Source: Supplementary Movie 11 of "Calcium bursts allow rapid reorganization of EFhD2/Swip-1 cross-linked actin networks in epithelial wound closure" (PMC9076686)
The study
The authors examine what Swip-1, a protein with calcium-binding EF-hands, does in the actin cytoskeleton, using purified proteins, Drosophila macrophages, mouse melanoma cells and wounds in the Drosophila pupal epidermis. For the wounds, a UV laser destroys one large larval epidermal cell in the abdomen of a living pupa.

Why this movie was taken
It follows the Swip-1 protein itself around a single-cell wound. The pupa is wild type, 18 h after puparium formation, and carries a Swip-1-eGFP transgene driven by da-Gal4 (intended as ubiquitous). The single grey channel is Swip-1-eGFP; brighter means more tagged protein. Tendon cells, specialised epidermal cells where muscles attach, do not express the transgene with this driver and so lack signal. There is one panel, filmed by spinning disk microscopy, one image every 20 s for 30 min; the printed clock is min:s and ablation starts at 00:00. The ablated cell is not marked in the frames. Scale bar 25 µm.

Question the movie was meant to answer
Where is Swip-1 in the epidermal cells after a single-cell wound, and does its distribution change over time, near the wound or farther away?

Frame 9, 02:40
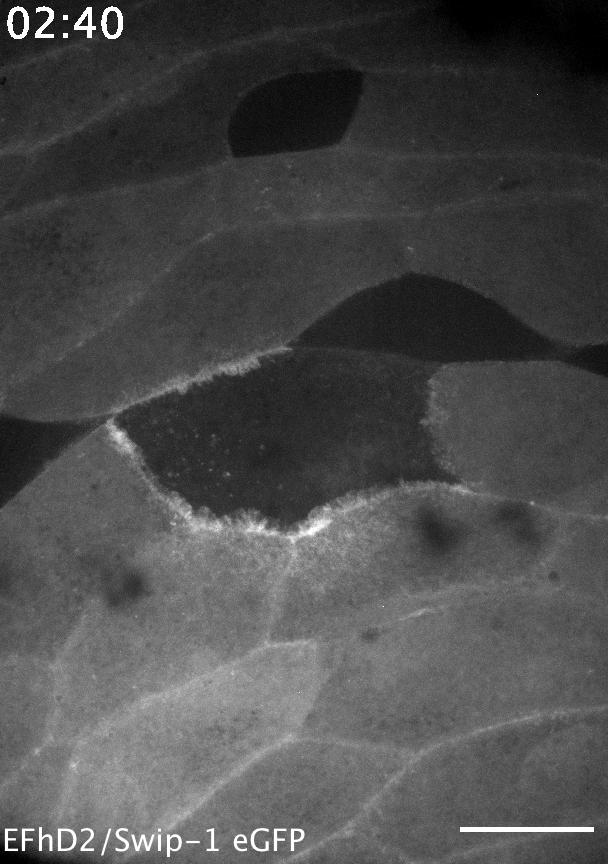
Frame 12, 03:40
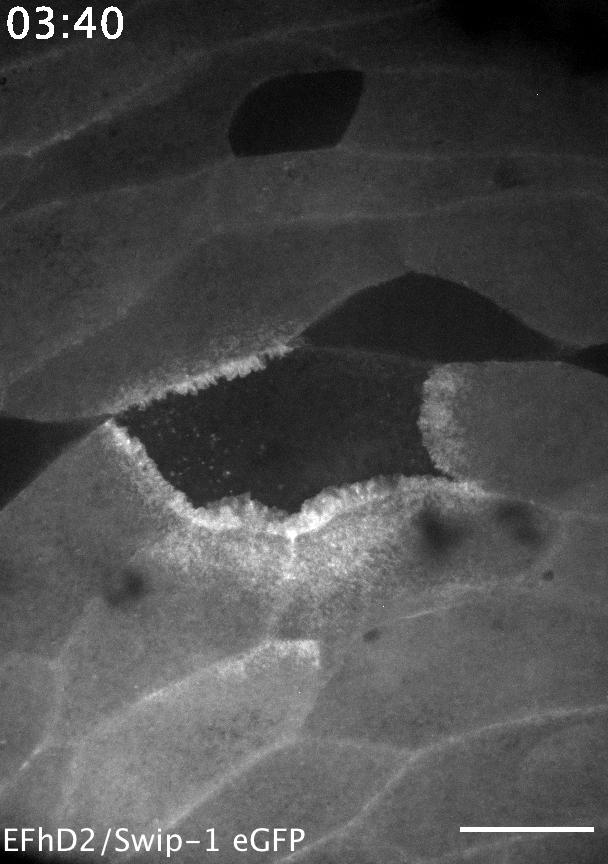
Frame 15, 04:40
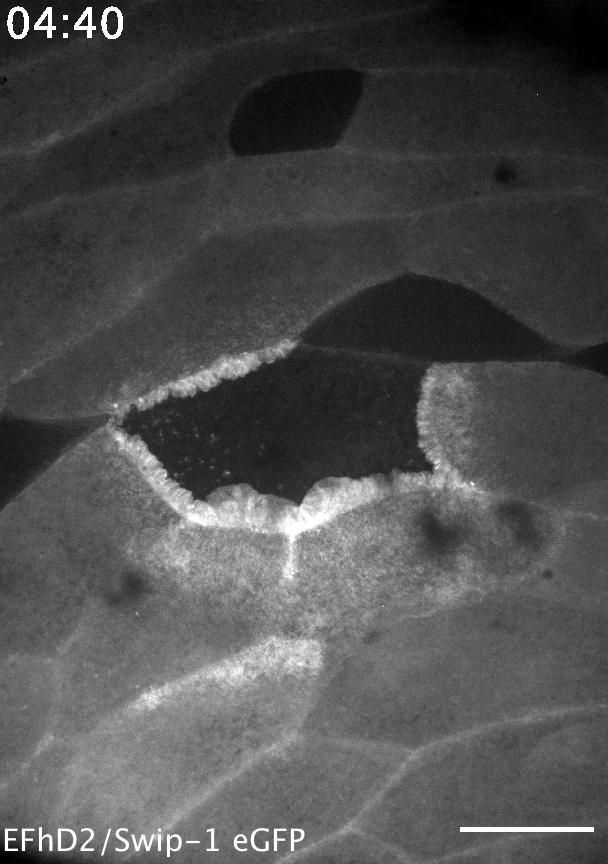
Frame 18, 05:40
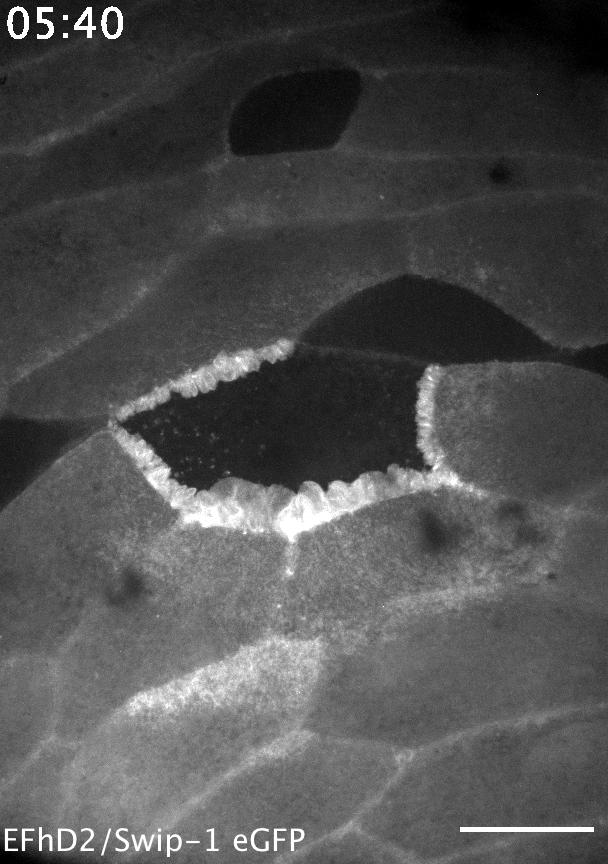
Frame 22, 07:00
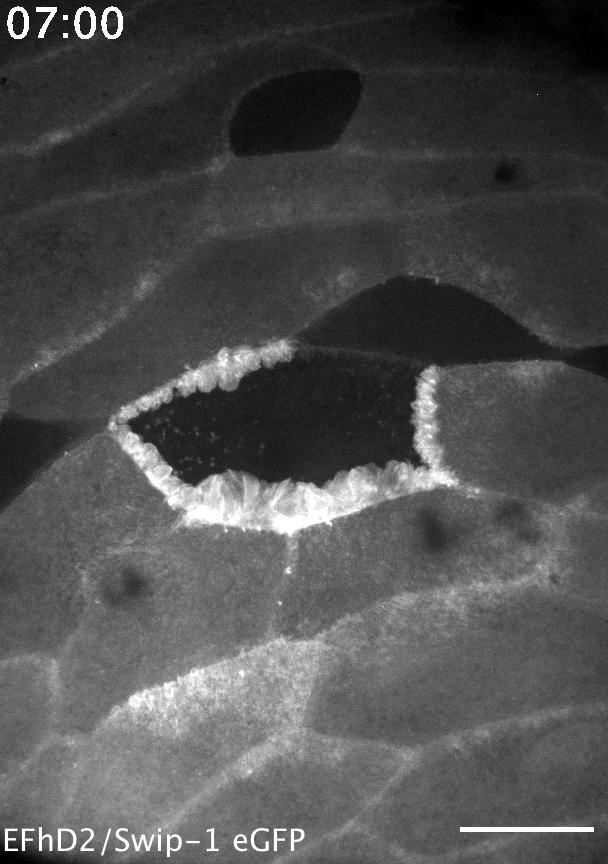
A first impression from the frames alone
A transient granular Swip-1 band starts at each wound-facing border, moves away from the wound and leaves lower signal behind it. Seen: the band rises behind the edge (02:40-03:40), its outer limit moves deeper while its origin dims (04:40-05:40), and the sequence repeats in second-row cells (03:40-09:00). In the right-hand neighbour one broad band resolves into a persistent edge fringe and a separate inward band. The movement is a few µm per minute. Established: cortical actin can behave as an excitable medium with travelling assembly waves. Inference: the band may be such a wave, restarted in each cell and reported by Swip-1. Directed cortical flow, or a gradient of delays within each cell, could look the same.

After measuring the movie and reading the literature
Actin-binding protein band sweeps outward around a wound
Minutes after one fly skin cell is killed, a grainy band of the actin-binding protein Swip-1 spreads away from the wound inside four of the six surrounding cells measured, and filamentous actin also rises later with distance in parts of two companion movies, one from an animal lacking Swip-1.

No movie here tests mechanism: there is no simultaneous actin, calcium or membrane signal during the event, and only one Swip-1 wound movie. What follows is a description with a likely reading.

When one larval epidermal cell is destroyed, neighbours build bright lamellipodia. Behind that edge a grainy Swip-1 band appears and moves away from the wound. I find it in 4 of 6 near cells measured. In the lower-right first-row cell, onset moves from 2.7 min within 8 µm of the wound to 6.0 min at 23-26 µm, about 5 µm/min. Drift and brightness changes do not explain it.

The first reader overstated two points. The band is absent or very shallow in the left and upper neighbours, and almost absent in the lower-right second-row cell, so it does not start at every border. And the darker wake is not special: cytoplasm the band never reached, and a cell with no band, dim about as much. The pace is also uneven: half-rise is simultaneous from 4.5 to 10.4 µm in one cell.

I saw no sign that grains travel with the front, but quiet cells give a similar zero-shift correlation, so flow is only made less likely.

In the companion Lifeact movies, F-actin also rises later with distance. In the swip-1 mutant this holds in both sectors measured, with peaks from 3.0 min at 12-18 µm to 6.0 min at 48-54 µm above the wound. In wild type it holds in 2 of 4 sectors, weakly; one sector shows nothing and another rises together. These sectors pool junctions and several cells. They suggest, but do not prove, that Swip-1 reports an actin response it is not needed to make.

An excitable wave is not established. A second-row corner lit while a dark gap separated it from the first-row band, and the band died mid-cell in two neighbours. Graded delays after the calcium rise, which the paper reports receding toward the wound, fit at least as well.

The paper prints this movie with the haze visible (Fig. 4d) and reports delayed lamellipodia in back rows, but I found no description or measurement of a band inside cells (Fig. 7 and Methods unread). The nearest opened work is the Xenopus gastrula wound wave, over a hundred times faster. What remains new is a slow, fading fly example. Next: fast two-colour actin and calcium imaging with a membrane control, and arp2/3 knockdown.

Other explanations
1. Graded delay set by a shared signal (about 40%): for, row-2 corner is lit at 3.67 min while a dark gap separates it from the row-1 band, and the band fades with distance. The paper reports calcium receding toward the margin within a minute. Against: nothing decisive. Not tested.
2. Excitable or restarted wave (about 30%): for, moving front and decay behind. Against: dies mid-cell in two cells, no constant speed, no refractory wake, crosses no border continuously.
3. Cortical flow of grains (about 12%): against, no displaced peak. But the synthetic control was one frame pair with no static background added; it recovered a 9 px shift at 100% and within 1 px at 30% retention, and failed at 10%. Static texture or compression could mask flow.
4. Focus, thickness or shape wave (about 12%): no membrane reporter. Against: absolute grain contrast doubles with the band (row 2, 4.1 to 7.6) while quiet cells stay near 2-3; no lateral drift. Axial focus not tested.
5. Overlapping lamellipodia (about 6%): fits the later row-2 fringe, not the earlier band 10-25 µm deep.
Saturation, drift and splicing: not supported.

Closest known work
Nearest opened: PMC10918254 (passages). Wounding Xenopus gastrula cells triggers an apical F-actin wave moving away through neighbours, closely following calcium, then junctional F-actin. Same: wound-triggered transient cortical rise, outward, multicellular. Different: 12-27 µm/s and undamped. Left as new: a fly larval epidermal example, about 5 µm/min, fading within cells, minutes after wounding.
PMC11519390 (passages): same wound model, Rac-WRC-Arp2/3 lamellipodia; no outward band in passages read.
PMC10070769 (passages): authors' review; no band in passages read.
PMC3718973 (Antunes 2013): could not be opened. From memory the actomyosin flow in fly notum runs toward the wound; unverified, and it could reduce novelty.
PMC3206032: abstract only; ventral F-actin waves in cultured cells, not wound-triggered.

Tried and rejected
'Every wound-facing border': 4 of 6 near cells, so false. Band-specific dark wake: false. Soluble-pool depletion as support: withdrawn, since a cell without a band dims as much. Transport of grains: not seen, test weak. A check stopped on an error in the wild-type left sector; the mutant was rerun for above and below only, left and right unmeasured. Lifeact scale assumed 113-115 px per 25 µm, measured 117-118, so distances are 2-4% too large. Outlines were drawn by eye; one mixes two cells. Speeds should not be compared between genotypes. Six or seven literature searches found no identical case, in the open collection only.

